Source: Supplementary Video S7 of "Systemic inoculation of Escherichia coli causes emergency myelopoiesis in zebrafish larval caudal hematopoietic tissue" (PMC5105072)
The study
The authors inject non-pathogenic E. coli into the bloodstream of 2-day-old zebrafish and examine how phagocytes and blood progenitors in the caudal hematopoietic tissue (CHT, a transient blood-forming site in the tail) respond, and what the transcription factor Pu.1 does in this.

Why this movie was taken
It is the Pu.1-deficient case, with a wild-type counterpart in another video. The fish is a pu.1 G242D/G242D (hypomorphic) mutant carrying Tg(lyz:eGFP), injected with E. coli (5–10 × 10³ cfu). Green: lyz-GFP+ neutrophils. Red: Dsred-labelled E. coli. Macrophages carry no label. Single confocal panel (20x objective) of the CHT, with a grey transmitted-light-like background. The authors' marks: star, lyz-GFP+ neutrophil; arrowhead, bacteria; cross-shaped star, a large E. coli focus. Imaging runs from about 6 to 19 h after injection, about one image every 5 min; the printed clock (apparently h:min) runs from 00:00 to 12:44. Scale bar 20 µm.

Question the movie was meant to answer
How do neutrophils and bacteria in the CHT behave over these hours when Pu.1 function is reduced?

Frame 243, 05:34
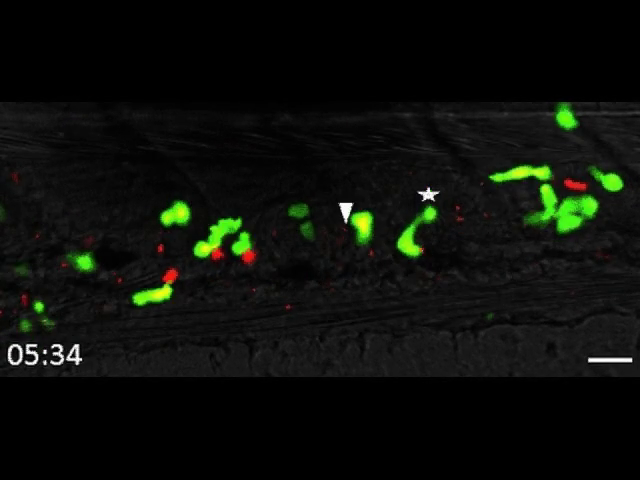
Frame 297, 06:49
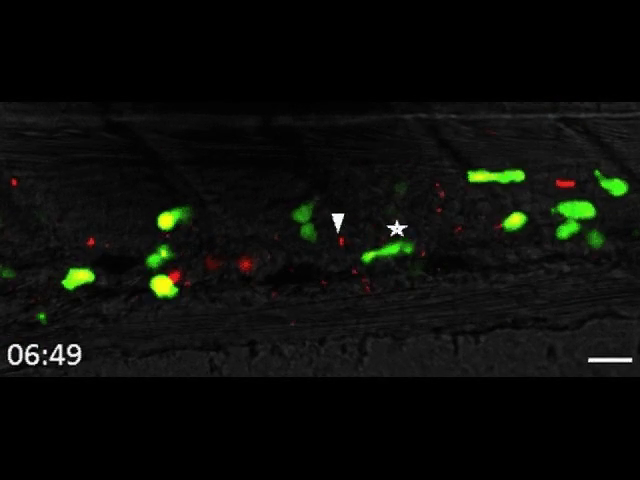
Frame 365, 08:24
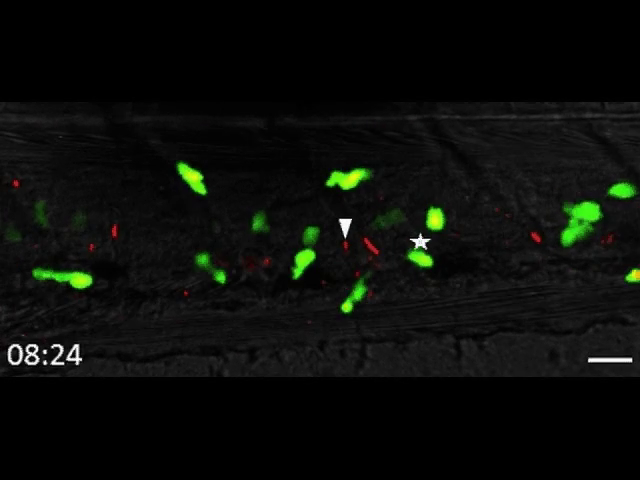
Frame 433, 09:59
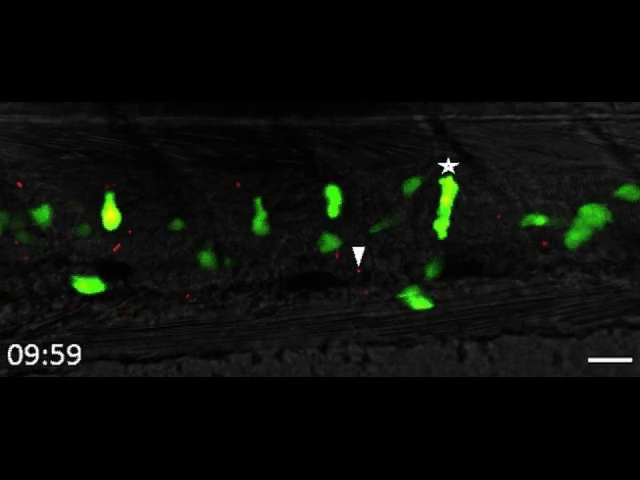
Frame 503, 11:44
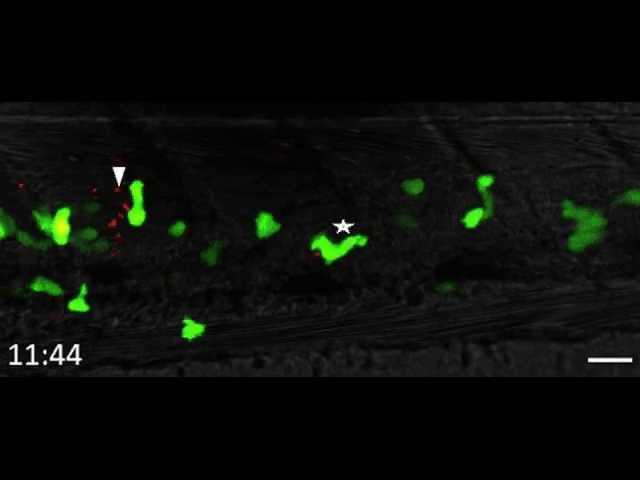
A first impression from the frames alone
A neutrophil keeps its body in place for over four hours while its process swings between opposite directions. Seen: if it is one cell, its body stays within roughly 6 µm from 06:04 to 10:44. Its process points along the tail at 07:29, dorsally at 07:49, the opposite way along the tail at 08:14-08:24, dorsally at 08:34, and back to the first direction at 09:19-09:39. The cell is smooth and round at 10:24 and elongated at 10:44. The notes treat neutrophils as crawlers and do not describe this. Inference: an anchored, polarity-switching state, such as sentinel-like probing of a vessel wall, a nucleus stuck at a narrow gap, or uropod adhesion with failed migration. Whether reduced Pu.1 favours it is a guess.

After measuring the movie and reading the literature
Neutrophil stays put for hours, then divides
One neutrophil in an infected Pu.1-mutant fish tail stayed in place for over four hours while swinging an arm in different directions, and then rounded up and became two cells, an ordinary kind of division that the authors mark in their other videos.

Does being held in place predict division? My control says this movie set cannot show it, so the result is one cell's story. That story is clear.

A neutrophil is usually seen as a crawler. This one, followed at every 5-min image, holds its body for over four hours: no step exceeds 3.2 um, and after drift correction it stays within 4.6 um of its median position. Meanwhile a process up to about 20 um long points right along the tail, left, briefly dorsally, left again, then right for most of 50 min. The first reader's observation stands.

The ending was hidden between the sampled frames. The cell becomes a smooth sphere for four images, 10:14-10:29. At 10:34 two touching spheres lie on either side of the old centre, and the original has shrunk from 464 to 315 px. Together they hold 85-98% of the estimated volume, depending on threshold. The 'elongated cell' at 10:44 is the pair pressed together; they then part as two elongated cells. Mitosis is by far the best reading, though no chromatin marker proves it; the dimmer right daughter leaves a small chance that a newcomer docked.

The authors' numbered divisions are the positive control. S3 no. 1, uninfected, and S4 no. 6, infected, both wild type, round up and split into slightly unequal daughters in the same way. Uninfected wild type also has sessile cells changing processes for 200 min or more. Pu.1 loss and infection are therefore not required, and the suggested sentinel or trapped states are untested rather than refuted.

I then checked all ten marked divisions. About six of eight mothers in S4 and one of two in S3 were stationary beforehand. But in the crowded S4 field 61-67% of all detected positions had been occupied for the previous hour, against 11-18% at random points. Six of eight is simply background. S3 no. 2 moved shortly before dividing, and many sessile cells never divided in view.

The paper reports lyz-GFP+ divisions, more after E. coli, in Fig 2F and Videos S3/S4. Fig 6A shows this cell unmarked at 08:29, and the passages on Video S7 do not mention a division. Neutrophil hyperplasia in this mutant is known. What is left as new is a single unmarked example in the mutant, with a long stationary prelude of unknown cause.

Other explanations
1. A second neutrophil docks at 10:34. Against: the resident shrinks from 464 to 315 px at that moment, both bodies are smooth spheres, nothing nearby at 10:29. For: the right daughter is dimmer (mean 173 vs 200), and volume is only 0.85 at the high threshold. About 8%.
2. Different neutrophils use the site in turn. Against: no gap, steps at most 3.2 um; a neighbour touching around 09:29-09:34 leaves again. About 5% for 06:04-10:29.
3. Anchoring at a vessel, sentinel probing, trapped nucleus or uropod. Not testable without vessel, nucleus or polarity markers; adhesion could coexist with division. About 20% that one of these is the main cause of the sessility.
4. Pu.1 loss or infection required. Against: sessile cells with changing process in uninfected wild type S3. About 5%; whether either enriches it is untestable here.
5. Rounding is death. Against: two motile GFP+ cells follow. Under 3%.
6. Drift, repeated frames, compression. Drift is smaller than the process reach; repeats only hold each image 3-4 frames. Under 2%.

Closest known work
PMC5105072 (source; text passages and Figs 1, 2, 6 opened) is nearest: same tissue, reporter and infection, with lyz-GFP+ divisions counted in wild type. New here: only that one such division also occurs, unmarked, in the pu.1 mutant movie, after over 4 h in place with process reversals.
PMC9288432 (opened by passages): treats pu.1 G242D/G242D as a model with neutrophil hyperplasia; its BrdU data are in c-myb-hyper fish. No single-cell movie in the passages read.
PMC10427629 (opened by passages): CHT-derived vs rostral neutrophils; no sessile dividing cell in the passages read.
PMC8453019 (opened by passages): CHT makes neutrophils from 2 dpf; no division in the passages read.
Abstract only: PMC12880755 (branched neutrophil migration model), PMC3625565 (marrow granulocyte imaging).

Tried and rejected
Sessility as a prelude to division: S3 no. 2 changes position shortly before splitting; S4 no. 1 and no. 4 are displaced or have too short a history; the S4 background explains the rest. The occupancy measure counts any cell at the site, not one identity, and is not drift-corrected.
Mutant vs wild type: occupied for the prior hour 23% in S7, 17% in S3, 1% in S6. Not used: one fish each, ages differ, S7 has a static cluster at the right edge, and the S6 figure is too low, since a montage shows a starred cell near one place for roughly 4 h.
Whether the cell ate bacteria first: red follows saturated green (correlation 0.85; level 142 vs 135 in other bright cells), so bleed-through cannot be excluded.
More divisions in S7 or S6: the other round candidates were moving, passing or out of focus. The detector found S3 no. 1 but needs isolated cells, so it gives no rate. S1 and S5 (macrophage reporters) were not opened.

